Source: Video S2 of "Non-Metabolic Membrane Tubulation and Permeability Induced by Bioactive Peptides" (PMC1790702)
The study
The authors compare six basic peptides that differ in size, charge and amphipathicity (penetratin, R9, RW9, RW16, RL16 and substance P) and test how each acts on model lipid membranes and on cultured cells.

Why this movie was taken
It is part of the video microscopy of giant unilamellar vesicles, cell-free lipid spheres 10 to 100 µm across, made by electroformation from egg phosphatidylcholine and phosphatidylglycerol (9/1) in low-salt HEPES buffer at 25°C. The peptide here is penetratin (pAntp), a 16-residue cell-penetrating peptide with 7 positive charges. In the methods, 2.5 µl of 50 µM peptide is added near the electrodes in a 2 ml chamber; the moment of addition relative to this clip is not stated. Single panel, grey transmitted light (the paper's matching still images are phase contrast), with no fluorescent marker. The printed clock runs from 17:23:13 to 17:24:51, about 99 s over 46 frames (about 2 s apart if evenly spaced). No scale bar.

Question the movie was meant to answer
Does the vesicle membrane change in shape or integrity in the presence of penetratin, and if so, how and where?

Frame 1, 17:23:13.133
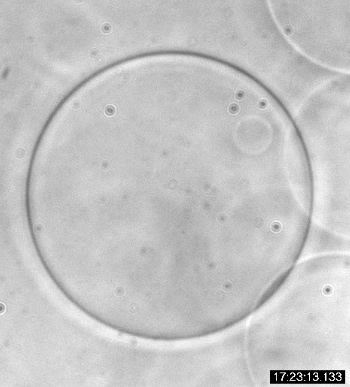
The giant vesicle is a cell-free model of a plasma membrane: a lipid bilayer, nominally a single one, closed around buffer, with no cytoskeleton, proteins or energy supply. About one lipid in ten is phosphatidylglycerol, whose negative headgroup gives penetratin's seven positive charges something to bind; the zwitterionic phosphatidylcholine supplies the rest of the fluid sheet. Low salt leaves that attraction weakly screened. Such a membrane bends easily but resists stretching, so its shape depends on tension, enclosed volume and any area mismatch between its two leaflets. Peptide added outside would meet the outer leaflet first, and the experiment asks whether binding alone can bend, tubulate or breach the bilayer.

For now the vesicle is intact and nearly spherical. Its outline is smooth and continuous, without visible buds, tubes or gaps. It is about 1% narrower along the axis facing the lower neighbour than across it, which hints that the membrane is not fully taut, although uneven shading at the rim could contribute. Neighbouring vesicles overlap it along one side, perhaps at different depths, so contact is not proven. The faint small ring within the outline is probably a smaller vesicle, either enclosed or lying above or below; the sharp dots also occur outside the vesicle and may be debris. Whether penetratin has already reached this membrane cannot be told, so this is a starting state rather than a peptide-free control.

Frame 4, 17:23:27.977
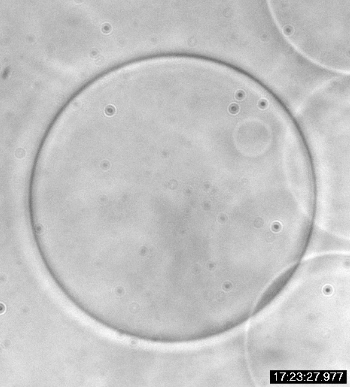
The vesicle has drifted as a whole by about one percent of its diameter, toward the lower neighbour, without measurable change in size. Its outline remains smooth and closed, still about 1% out of round, with no bud, tube or gap, so any penetratin already bound has not visibly altered membrane area or enclosed volume over these 15 s. Slow buffer flow probably carries it; whether adding peptide stirred that flow cannot be told.

The overlap with the lower neighbour widens because this vesicle slides across it while the neighbour stays nearly still. The vesicle's shorter axis points toward that neighbour, so light pressing cannot be excluded. However, the outlines cross without the straight contact zone expected from peptide-driven adhesion, which favours two vesicles at different depths.

The sharp dots inside and outside the outline hold their positions as the vesicle moves, so they are debris on glass or optics rather than enclosed lipid. The small faint ring moves a little under one percent of the large diameter, toward the lower side but not sideways with the large vesicle, so it is probably a separate small vesicle, still of uncertain depth.

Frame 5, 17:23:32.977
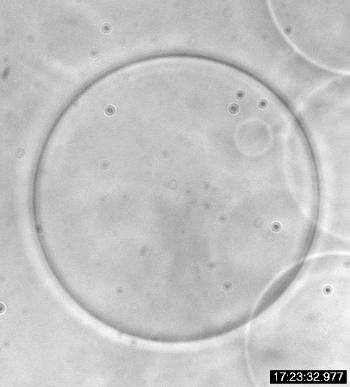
The vesicle keeps drifting as an intact body, now sideways toward the neighbours by a little over one percent of its diameter in 5 s, about three times faster than its average before. Its diameter is unchanged and its outline stays smooth, so there is still no visible sign that penetratin has altered enclosed volume or integrity. It remains slightly oval, by a little over one percent, so some spare membrane area is possible. Buffer flow or convection remains the likely driver; drift alone says nothing about peptide binding.

The overlaps widen while the neighbours stay nearly still, and the outlines cross without a straight contact zone, again favouring vesicles at different depths over adhesion. The darker band along the membrane between the two crossings probably comes from phase-contrast shading or focus, not bilayer thickening. The dark spot now on the opposite edge is no membrane aggregate either: it stayed put while the membrane moved onto it.

The small faint vesicle shifts the same way but only about a third as far, so it is not fixed to this membrane; whether it is enclosed remains open.

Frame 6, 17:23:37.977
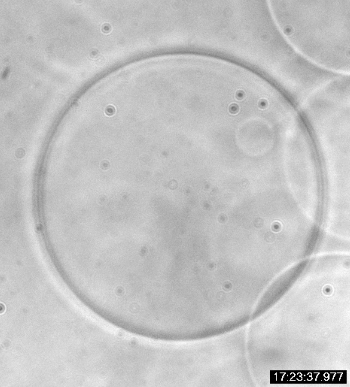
The vesicle is still closed, but its rim has changed: the thin edge is now a broader, softer band, split into parallel lines on the two flanks. Measured at mid-band, the diameter is essentially unchanged, so neither swelling nor shrinkage is evident. The vesicle has moved more than one percent of its diameter further sideways and, reversing its earlier course, about one percent away from the lower neighbour.

The neighbours and fixed debris remain sharp, so a general focus shift is unlikely. A change in this vesicle's depth or tilt could broaden its rim, as could a departure from a spherical shape that places its outline at two heights. A real membrane effect remains possible, such as penetratin freeing slack area that undulates faster than the camera resolves, but no bud, tube or hole is visible.

The small vesicle again follows only partway. Its ring now opens on the side facing the large rim, the first local change in a membrane here. A gap could mean rupture, but the ring keeps its size elsewhere, which favours something meeting it at that point.

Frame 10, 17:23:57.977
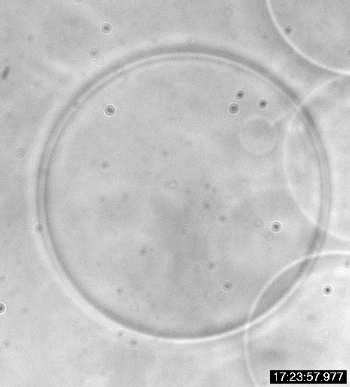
The membrane now shows a first candidate for tubulation: a faint strand runs between the small vesicle and the large vesicle's edge, near its crossing with a neighbour. It is already visible by 17:23:43, within about 5 s of the opening in the small vesicle's ring, and meets the ring at that opening, so the gap was probably this junction. The strand may be a thin lipid tube, but growth cannot be separated from a pre-existing tether coming into focus, and attachment to the large membrane is unproven. If penetratin made it, binding to the lipid headgroups probably created a curvature or area mismatch between leaflets.

The large vesicle remains closed, with no measurable diameter change, while drifting about two percent of its diameter. Its doubled rim has persisted for 20 s and spread to the top flank, too steadily for movement blur. The two lines merge on the lower side and stand up to about 3% of the diameter apart elsewhere. Beside sharp neighbours, this suggests that the vesicle changed depth or tilt, or that slack membrane holds an outline slightly different at two heights; rapid membrane ripples are less likely.

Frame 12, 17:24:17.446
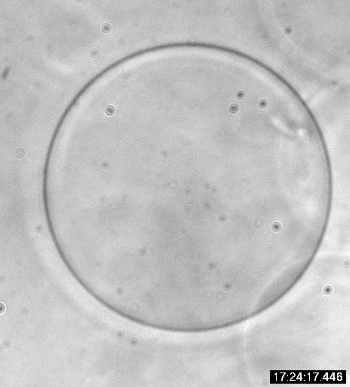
A lipid structure beside the large vesicle's membrane is now much clearer: a thick, kinked strand running to a compact knot, lying within the projected outline just short of the rim. The record has a 14 s gap just before this view, so its appearance was not filmed. It runs at a different angle from the earlier faint strand, so it may be that strand moved or another one at this depth. If it is an inward tube, penetratin would have to favour negative curvature, as reported for fluid membranes in other work (PMC2276244). But electroformed vesicles containing phosphatidylglycerol can also carry inward tubes without any peptide (PMC6081385), and neither attachment nor enclosure is proven here.

The large membrane remains closed after drifting about two percent of its diameter, and it has become rounder: the slight oval of the first half minute, about 1%, has fallen to 0.2% or less. Its mean diameter differs by only about 0.3%. A slack membrane made taut would round up this way, for example if a tube or small vesicle took up spare area, but moving off the lower neighbour could do the same.

The doubled rim has sharpened to one line while the neighbours blurred, so the focal plane probably moved as well; the fixed dots stay sharp because they sit on the optics. The small vesicle's fading to a faint arc is therefore no evidence of collapse.

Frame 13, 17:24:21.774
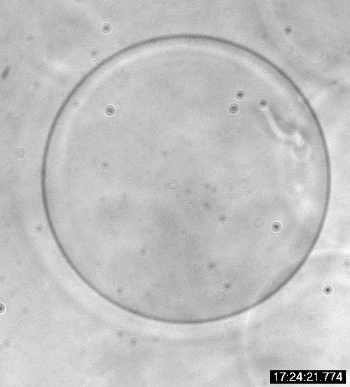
The lipid strand has lengthened in view and curved, behaving as a soft, flexible filament rather than a rigid aggregate. In about 4 s its visible length has grown by roughly half: the far end lies deeper within the vesicle's outline, while the knot has shifted the opposite way. A faint loop now shows beyond the knot, so the knot is probably a fold or junction. The large rim's focus changed little, which makes growth of a lipid tube plausible, but the strand could equally have swung into the focal plane, and its far end falls on a fixed dot that hides where it stops. If it is growing, penetratin bound to phosphatidylglycerol may be drawing bilayer area into tubes; no root on the large membrane is visible.

The large vesicle has drifted about three percent of its diameter away from the lower neighbour, faster than before. It stays round, closed and unchanged in size, so any tube has taken too little area to measure. The overlap shrinks without the membranes pulling on each other, further evidence against adhesion.

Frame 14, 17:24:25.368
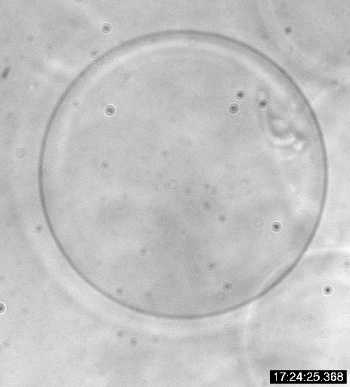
The lipid strand now presents as a tight, irregular hook with contorted light and dark segments, about 4 s after appearing as a gently curved filament. A faint darker trace continues past the hook and the fixed dot, so part of the strand lies out of focus and the change combines bending with tilt. Such flexibility fits a soft bilayer tube or string of small vesicles, moved by thermal motion and flow. The elongation noted before has not continued as simple outward growth, which weakens it as evidence of tube growth.

The large vesicle moved nearly two percent of its diameter, mostly away from the lower neighbour, while the knot stayed put or moved slightly the opposite way. The knot is therefore not rigidly fixed to the adjacent membrane, though a sliding or slack tether remains possible. The membrane stays closed, round and unchanged in diameter; its softer rim probably reflects focus. Penetratin could be remodelling lipid into this structure, but its origin remains unseen.

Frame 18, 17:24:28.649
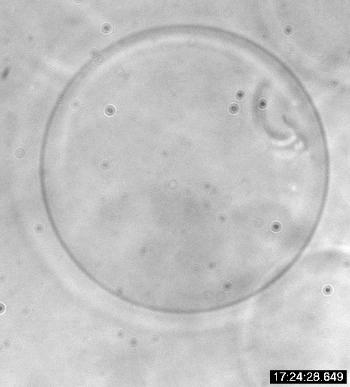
The lipid strand now shows as a smooth, open curve with two arms, as expected of a soft bilayer tube rocked by flow and thermal motion. Its even outline along the long arm, about a fifth of the vesicle's diameter before the bend, favours a tube over a string of small vesicles. That arm follows the faint trace seen earlier and runs past the fixed dot, so this length had been out of focus rather than newly grown.

The short arm showed first as a spot at its free end, then as a line joined toward the knot. Growth from the knot should advance its tip; this order fits tilting into focus better. Penetratin may have made the tube, but elongation is still not demonstrated.

The vesicle drifted about two percent further from the lower neighbour while the knot hardly moved, again arguing against rigid anchoring. The membrane stays closed and round, with unchanged diameter.

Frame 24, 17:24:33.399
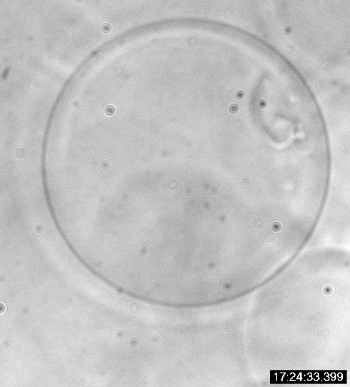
The lipid strand is bending onto itself, curling its two arms into a nearly closed loop, as a soft bilayer tube can when thermal motion and flow shift it. The short arm first swings abruptly, within about a second, as the knot moves with it, then rounds more gradually into an arc. The long arm stays smooth and about the same length, so this is reshaping, probably with some tilt, rather than growth. Penetratin may have produced the tube, but bending alone cannot show that.

The vesicle drifts a little over two percent of its diameter, away from the lower neighbour. This time the knot and the long arm's free end travel the same way by about as much, whereas the knot had hardly followed before. That weakens my case against a connection: a slack tether or enclosure now looks more plausible, although shared flow would do the same and no root is visible.

The large membrane stays closed, round and unchanged in diameter, with no visible new bud or breach.

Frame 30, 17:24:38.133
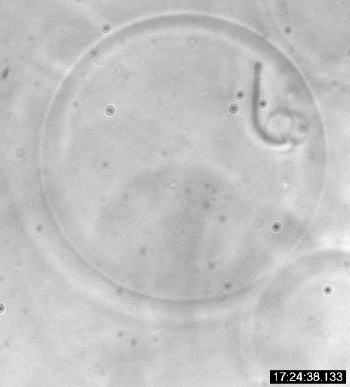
The lipid strand now reads most clearly as a bilayer tube: a smooth, even arm ending in a compact tip, bent through a curve into a rounded loop. The long arm straightens progressively over about 4 s, before and during an abrupt focal change, so part of the reshaping is real. The sudden sharpening is focus, since the large rim and the neighbour's edge lose contrast together. The tube's apparent extra length therefore cannot be credited to growth.

Its tip ends well inside the vesicle's outline, at about four fifths of the radius, with no visible link to the rim. At the knot, a small rounded body now appears beside the loop. Tube and attached small vesicles are both possible there, and penetratin-driven curvature remains a plausible but unobserved origin.

The large rim fades while reversing from a dark to a light line, as a thin edge can when focus sweeps through it, so the tube and the vesicle's equator may lie at similar depths; that would allow enclosure but does not prove it. The large membrane drifts nearly three percent, part of which may come from the focal change, and stays closed, round and unchanged in diameter within error; its faded rim is not a breach.

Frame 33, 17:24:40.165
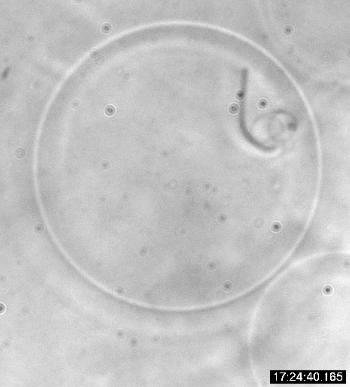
The lipid tube keeps its length and hooked shape, and its position inside the large vesicle is now better supported. As focus returns, the vesicle's rim and the tube are sharp together. If that rim marks the equator, a tube at this depth and within the outline should lie in the lumen; limited focal depth keeps this short of proof. An inward tube would fit penetratin-driven negative curvature, but its formation and any root on the membrane remain unseen.

Beyond the hook, a thin arc now leads to a compact dark body, with two faint rings overlapping: a coiled continuation or attached small vesicles.

The vesicle's outline shifts about four percent of its diameter, almost all within the last 0.6 s. The tube moves sideways with it, by about three percent, whereas the lower neighbour does not follow sideways, so a stage movement is unlikely to explain this. Refocusing or a brief flow pulse could, and the shared step fits a tube carried by this vesicle. The large membrane stays closed, round and unchanged in diameter, confirming its faded rim was no breach.

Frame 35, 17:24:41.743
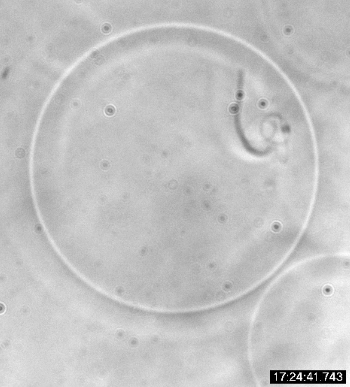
The lipid tube now travels with the large vesicle while still flexing, as expected if it is enclosed and carried by the lumen. Over 1.6 s its free tip shifts by about the same distance and direction as the large membrane, roughly one and a half percent of the vesicle's diameter, while the lower neighbour hardly moves. A stage shift therefore explains little of this step, but shared external flow or a slack tether could still produce the match.

The hook deepens progressively beyond this shared motion, and the coil beside it draws into a smaller oval next to the dark body. The long arm keeps about the same length, so a soft bilayer is bending and probably tilting rather than growing. The clearer oval could be a small vesicle or a loop of tube, and further faint rings lie below the dark body. Penetratin remains a plausible cause of this structure, but its formation and root remain unseen. The large membrane stays closed, round and unchanged in diameter.

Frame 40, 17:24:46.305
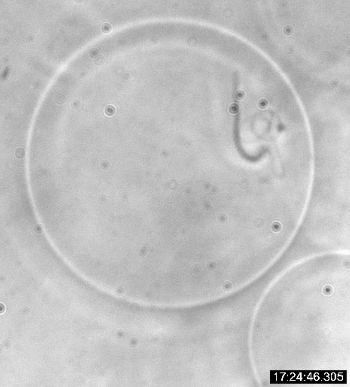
The tube is refolding again, and a new part of the structure shows: a narrow, closed-ended loop lengthens from beside the dark body, away from the free tip, mostly in the first 2 s and then more slowly. It gains about 5% of the vesicle's diameter. Lipid could be feeding into it from the coil, whose oval fades, but a fold tilting into focus looks the same, so growth is not established. It reaches toward the vesicle's interior, without a visible root on the rim.

The long arm keeps its length while its curve tightens step by step into a J, as expected of a flexible bilayer tube.

The large membrane drifts about two percent, further from the lower neighbour, and the tube follows only the sideways part; its bend moves the opposite way otherwise. This weakens the earlier match in motion as evidence of enclosure and argues against rigid anchoring, though circulating lumen fluid could explain it. Any penetratin effect remains local: the large vesicle is still closed, round and unchanged in diameter.

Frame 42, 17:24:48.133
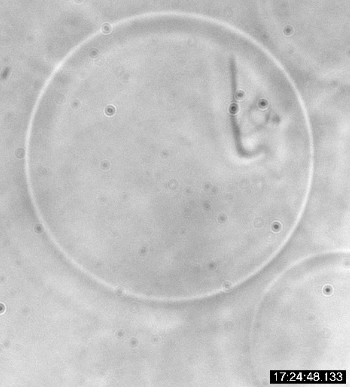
The tube is unbending. Its long arm straightens and the rounded J becomes a tighter corner, with the short arm lying flatter, as a flexible bilayer tube can do under flow or thermal motion. The free tip advances about twice as far as the large vesicle, mostly in the first second, while the bend follows less. The arm looks about 3% of the vesicle's diameter longer, but straightening, lipid passing around the bend, or tilt could each account for that, so growth remains unproven.

The narrow loop fades and is no longer distinct, so its earlier lengthening was probably a fold passing through focus rather than lasting growth. The lower neighbour's rim also fades, supporting a change in focal depth.

The dark body and oval now drift broadly with the vesicle, which again allows enclosure or a slack connection. No root is visible, and penetratin's role is still inferred. The large membrane stays closed, round and unchanged in diameter.

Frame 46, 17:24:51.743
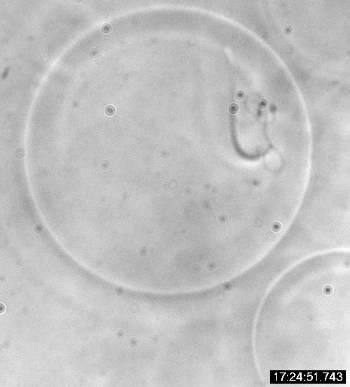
The lipid tube now appears as part of a connected membrane network: its short arm meets a small rounded vesicle, and a much thinner strand runs from that junction back to the dark bodies. The small vesicle emerges gradually, first as a faint outline and then as a clear oval, while the lower neighbour's rim sharpens and the large rim softens. It was therefore probably there already and came into focus rather than budding off now. It sits just beyond the short arm, where the narrow closed-ended loop was seen before, so the two may be one lobe viewed at different tilts.

The bend opens into a rounder curve and sinks slightly, while the large vesicle drifts about two and a half percent of its diameter the opposite way. The dark bodies move with the vesicle, and so does the free tip, but the tip turns pale, so the arm is tilting and its apparent lengthening is not reliable growth.

To the clip's end, the large membrane stays closed, round and unchanged in diameter. Tubes and vesicles inside its outline fit penetratin-driven inward bending without gross rupture, but enclosure, formation and a root remain unproven.

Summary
The giant vesicle is a fluid lipid sheet around buffer, without cytoskeleton or energy supply, so any shape change must come from peptide binding, tension, spare area or flow. Penetratin's positive charges should bind the negative phosphatidylglycerol, probably creating an area or curvature mismatch between leaflets. At 17:23:13 the membrane was smooth and about 1% out of round, with only a faint small vesicle inside its outline. From 17:23:38 its rim doubled and the small vesicle's ring opened on one side; by 17:23:43 a faint strand met it there. After a 14 s gap in the record, at 17:24:17, the rim was a single, rounder line and a thicker, kinked lipid strand was clear near the flank. By 17:24:28 it read as a smooth tube, which then curled, straightened and hooked without demonstrable growth. At 17:24:40 it was sharp together with the vesicle's rim, favouring a position in the lumen. By 17:24:51 it met a small rounded vesicle and a finer strand. Throughout, the large vesicle drifted but stayed closed, its diameter constant to about half a percent; later changes in its rim mostly reflected focus.

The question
The movie answers partly. Integrity is the clearer part: the outline is closed and its diameter unchanged from 17:23:13 to 17:24:51, so there is no rupture or collapse, although small pores or leakage would not show. The shape change is local: a flexible tube with associated small vesicles, absent from view at the start and clear at 17:24:28, 17:24:40 and 17:24:51, always projecting inside the outline. From 17:24:37 to 17:24:50 the vesicle drifted nearly 6% of its diameter while the tube's free tip stayed about four fifths of a radius from its centre, which supports enclosure or attachment. This fits inward tubulation driven by penetratin, which other work reports in fluid membranes together with signs of negative curvature (PMC2276244). However, the tube first became clear across the gap in the record, no root was seen, focus shifted, and there is no peptide-free control. Electroformed vesicles of similar charged lipids can carry inward tubes without peptide (PMC6081385), so penetratin's causal role is inferred. No straight contact zone forms with the neighbours, unlike the adhesion in the companion penetratin clip.

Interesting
1. The tube stays extended and bends freely with no visible pulling force. A tether under tension normally retracts, so spontaneous curvature, from peptide or from unequal leaflets, may stabilise it, or it may be detached. Moderately sure of the persistence, unsure of the cause. Test: vary membrane tension by micropipette aspiration and wash peptide out.

2. The visible tube probably holds only about 1% of the large vesicle's area, judged from its apparent length and width. Drawing it from a taut sphere would shrink the diameter by about half a percent, at the edge of what could be measured across focus changes; no shrinkage was found. The slight early oval is far too small a reserve, so the lipid would have to come from hidden slack or another membrane. Fluorescent lipid and confocal volumes, plus an enclosed dye for leakage, could check this.

3. The tube appears in the region where the small vesicle and faint strand were seen first. That vesicle, about an eighth of the large one's diameter, holds roughly 1.5% of its area, enough lipid for the tube. It may be the source or a pre-existing defect where tubes nucleate. Low confidence, because focus changed between views. Test: image in three dimensions from before addition, comparing vesicles with and without such inclusions. Phosphatidylglycerol is not strictly needed, since penetratin also tubulates pure phosphatidylcholine vesicles, with thinner tubes (PMC2276244).

